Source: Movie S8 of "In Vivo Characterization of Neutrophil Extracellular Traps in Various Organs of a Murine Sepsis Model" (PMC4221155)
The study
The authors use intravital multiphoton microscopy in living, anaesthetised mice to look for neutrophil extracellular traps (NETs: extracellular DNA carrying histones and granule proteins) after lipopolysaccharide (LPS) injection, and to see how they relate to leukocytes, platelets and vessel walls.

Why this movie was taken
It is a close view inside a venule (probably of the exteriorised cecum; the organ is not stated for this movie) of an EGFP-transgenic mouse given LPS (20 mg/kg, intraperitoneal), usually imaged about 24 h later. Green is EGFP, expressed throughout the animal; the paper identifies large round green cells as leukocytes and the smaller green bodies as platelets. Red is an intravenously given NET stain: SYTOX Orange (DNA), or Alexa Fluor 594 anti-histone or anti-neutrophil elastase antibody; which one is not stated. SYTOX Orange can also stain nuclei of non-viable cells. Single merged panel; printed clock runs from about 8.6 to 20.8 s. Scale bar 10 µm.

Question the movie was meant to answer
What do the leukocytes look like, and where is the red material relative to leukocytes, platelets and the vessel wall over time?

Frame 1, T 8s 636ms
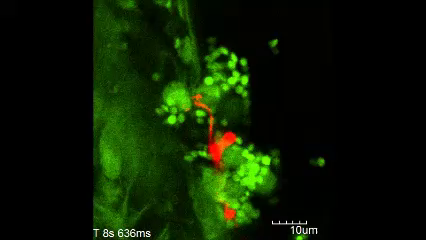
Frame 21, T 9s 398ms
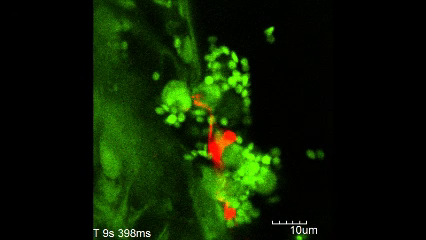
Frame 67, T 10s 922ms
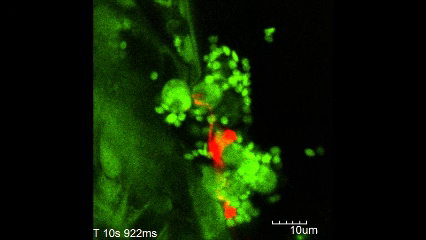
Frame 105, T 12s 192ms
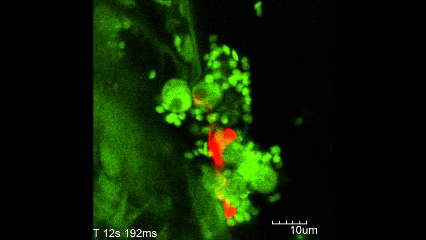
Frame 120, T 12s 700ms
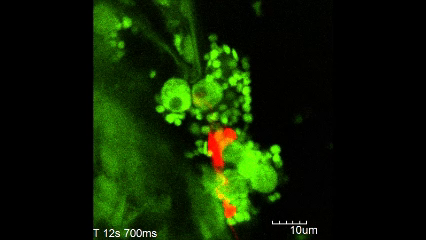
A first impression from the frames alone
The lobed mass may be the NET source: a cell-sized body with a horseshoe of stain around residual EGFP. Seen: two lobes of nearly pure NET stain are joined by a zone where stain and EGFP overlap. A small, dim EGFP body sits in the notch beside the strand root (frames 1-105 and 235-365). The mass looks V-shaped in one set of planes (250-303) and arched in another (115-212), as expected for a curved object about 10 µm across. The strand rises from one lobe. Inference: this resembles the lobed or ring-like nucleus of a dying or NET-forming leukocyte that still holds some cytoplasm, with the strand drawn from it. The notes treated 'dying nucleus' and 'NET' as alternatives, but they could be stages of one cell. Overlap in one optical plane could also come from a separate EGFP cell above or below.

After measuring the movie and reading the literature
Stained lump may be the strand's source cell
In a septic mouse vein, one cell-sized lump of stained trap material is joined to a thin strand and overlaps green cell material, but the film cannot show whether it is the dying cell that made the strand or trap material pressed against neighbouring cells.

What cannot be tested comes first: without a z-stack, membrane dye or named stain, nobody can say from this movie whether the stain and EGFP belong to one cell. The observation itself holds for this one mass.

The bright red mass, 51-81 µm² depending on focus, is about leukocyte-sized. Its left lobe is stain without EGFP in 49 of 49 distinct scans; a real overlap zone is present in 49 of 49, far above the 0.38 spill of EGFP into red. The right lobe is nearly EGFP-free in 25 scans but clearly green in 8, so it depends on plane. Shape changes go with focus; lateral drift is under 4 px.

The strand joins the left lobe without a break in 33 of 49 scans, failing where it leaves focus. The reader's refuting case, a strand passing over without joining, is not seen at this resolution. But the full path to the upper leukocyte passes in only 13 scans and the lower thread in 19.

The weak point is the 'residual EGFP'. The body in the notch, about 7 µm, carries no stain beyond spill in 49 of 49 scans. It looks like a separate cell pressed into the mass. No green gap divides it from the overlap zone (0 of 49), which speaks for one cell; yet clearly separate leukocytes show a gap in only 20 of 49, so this is weak evidence. Red and green are inversely related in unsaturated overlap pixels in 47 of 49 scans (median rho -0.30), leaning weakly toward two objects.

Context is mixed. In Fig 1A-ii, apparently the same aggregate, red runs on along the wall, and S6 shows platelets embedded in a red mass: both suit extracellular material. S2's mixed body with a strand and the tailed red bodies with yellow centres in Fig 7 suit a NET-bearing cell. The exact two-lobed form is in 0 of 5 other movies opened.

The paper shows the mass in Fig 5vi but names the vacuolated leukocyte at the other end of the strand as source. Nothing is released in 12 s, so the movie establishes neither direction. That nucleus and NET can be stages of one cell is known from culture (PMC6138659), where lobes are lost before release. In liver, several markers were needed to separate NETs from damaged cells (PMC4389265).

Verdict: a real structure, already pictured; its identity and role as source are unresolved. What remains is a caution about one source assignment.

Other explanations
1. Remnant of a dying or NET-forming leukocyte with residual EGFP (about 35%; that it is also the strand's source, about 18%). For: cell size, two lobes, real overlap in 49/49, no green gap, S2's mixed body with a strand, and Fig 7iii, v, where tailed cell-sized red bodies with a yellow centre are called anchored NETs. Against: notch body unstained 49/49, left lobe without EGFP 49/49, red continues on both sides, direction unknown.
2. Permeable nucleus of a dead cell that is not a NET source, with NET stuck to it (about 10%). For: SYTOX Orange stains non-viable nuclei. Against: strand joins in plane; stain not named.
3. Strand released by the upper vacuolated leukocyte, as the authors say. Compatible with the best reading. The path to that cell is unbroken in 13 of 49 scans; release was not seen.
4. Bleed-through, chroma blur or drift (under 5%): spill 0.38 cannot give R>200 at these green levels.

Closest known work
Nearest: PMC4221155 (source, opened): same aggregate pictured, another cell named as source; Fig 7 shows comparable bodies.
PMC6138659 (opened, passages): cultured human neutrophils lose nuclear lobes, chromatin fills the cell, the membrane ruptures and the NET is released. Same: nucleus and NET as stages of one cell. Differs: in vitro, followed over time, membrane-labelled; lobes are lost before release.
PMC4389265 (opened, passages): mouse liver, MRSA; NETs anchored to the wall; several components needed to separate NETs from damaged cells; neutrophils not seen taking up Sytox.
PMC9190083 (opened, passages): review, two-photon SYTOX Orange and elastase images in LPS-inflamed brain.
PMC10897202: not opened, abstract only.
Left as new: only the unproved suggestion that this particular mass, not the vacuolated leukocyte, is the strand's source.

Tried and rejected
- Green-gap test for separate cells: no gap in 0 of 49 scans at the overlap-notch border, but its controls mostly fail too (20 of 49; and 1.00), so it decides nothing.
- Correlating overlap-zone green with other regions: 0.79 with the notch body, 0.69-0.98 elsewhere; all follow focus.
- Mean red in mixed versus pure pixels: little difference (227 vs 223, 224 vs 231), against simple partial volume but limited by saturation. Restricting to unsaturated pixels gave a weak negative relation, 47 of 49.
- Nuclear texture: blocked by saturation.
- Identifying the stain for S8: not stated in passages read.

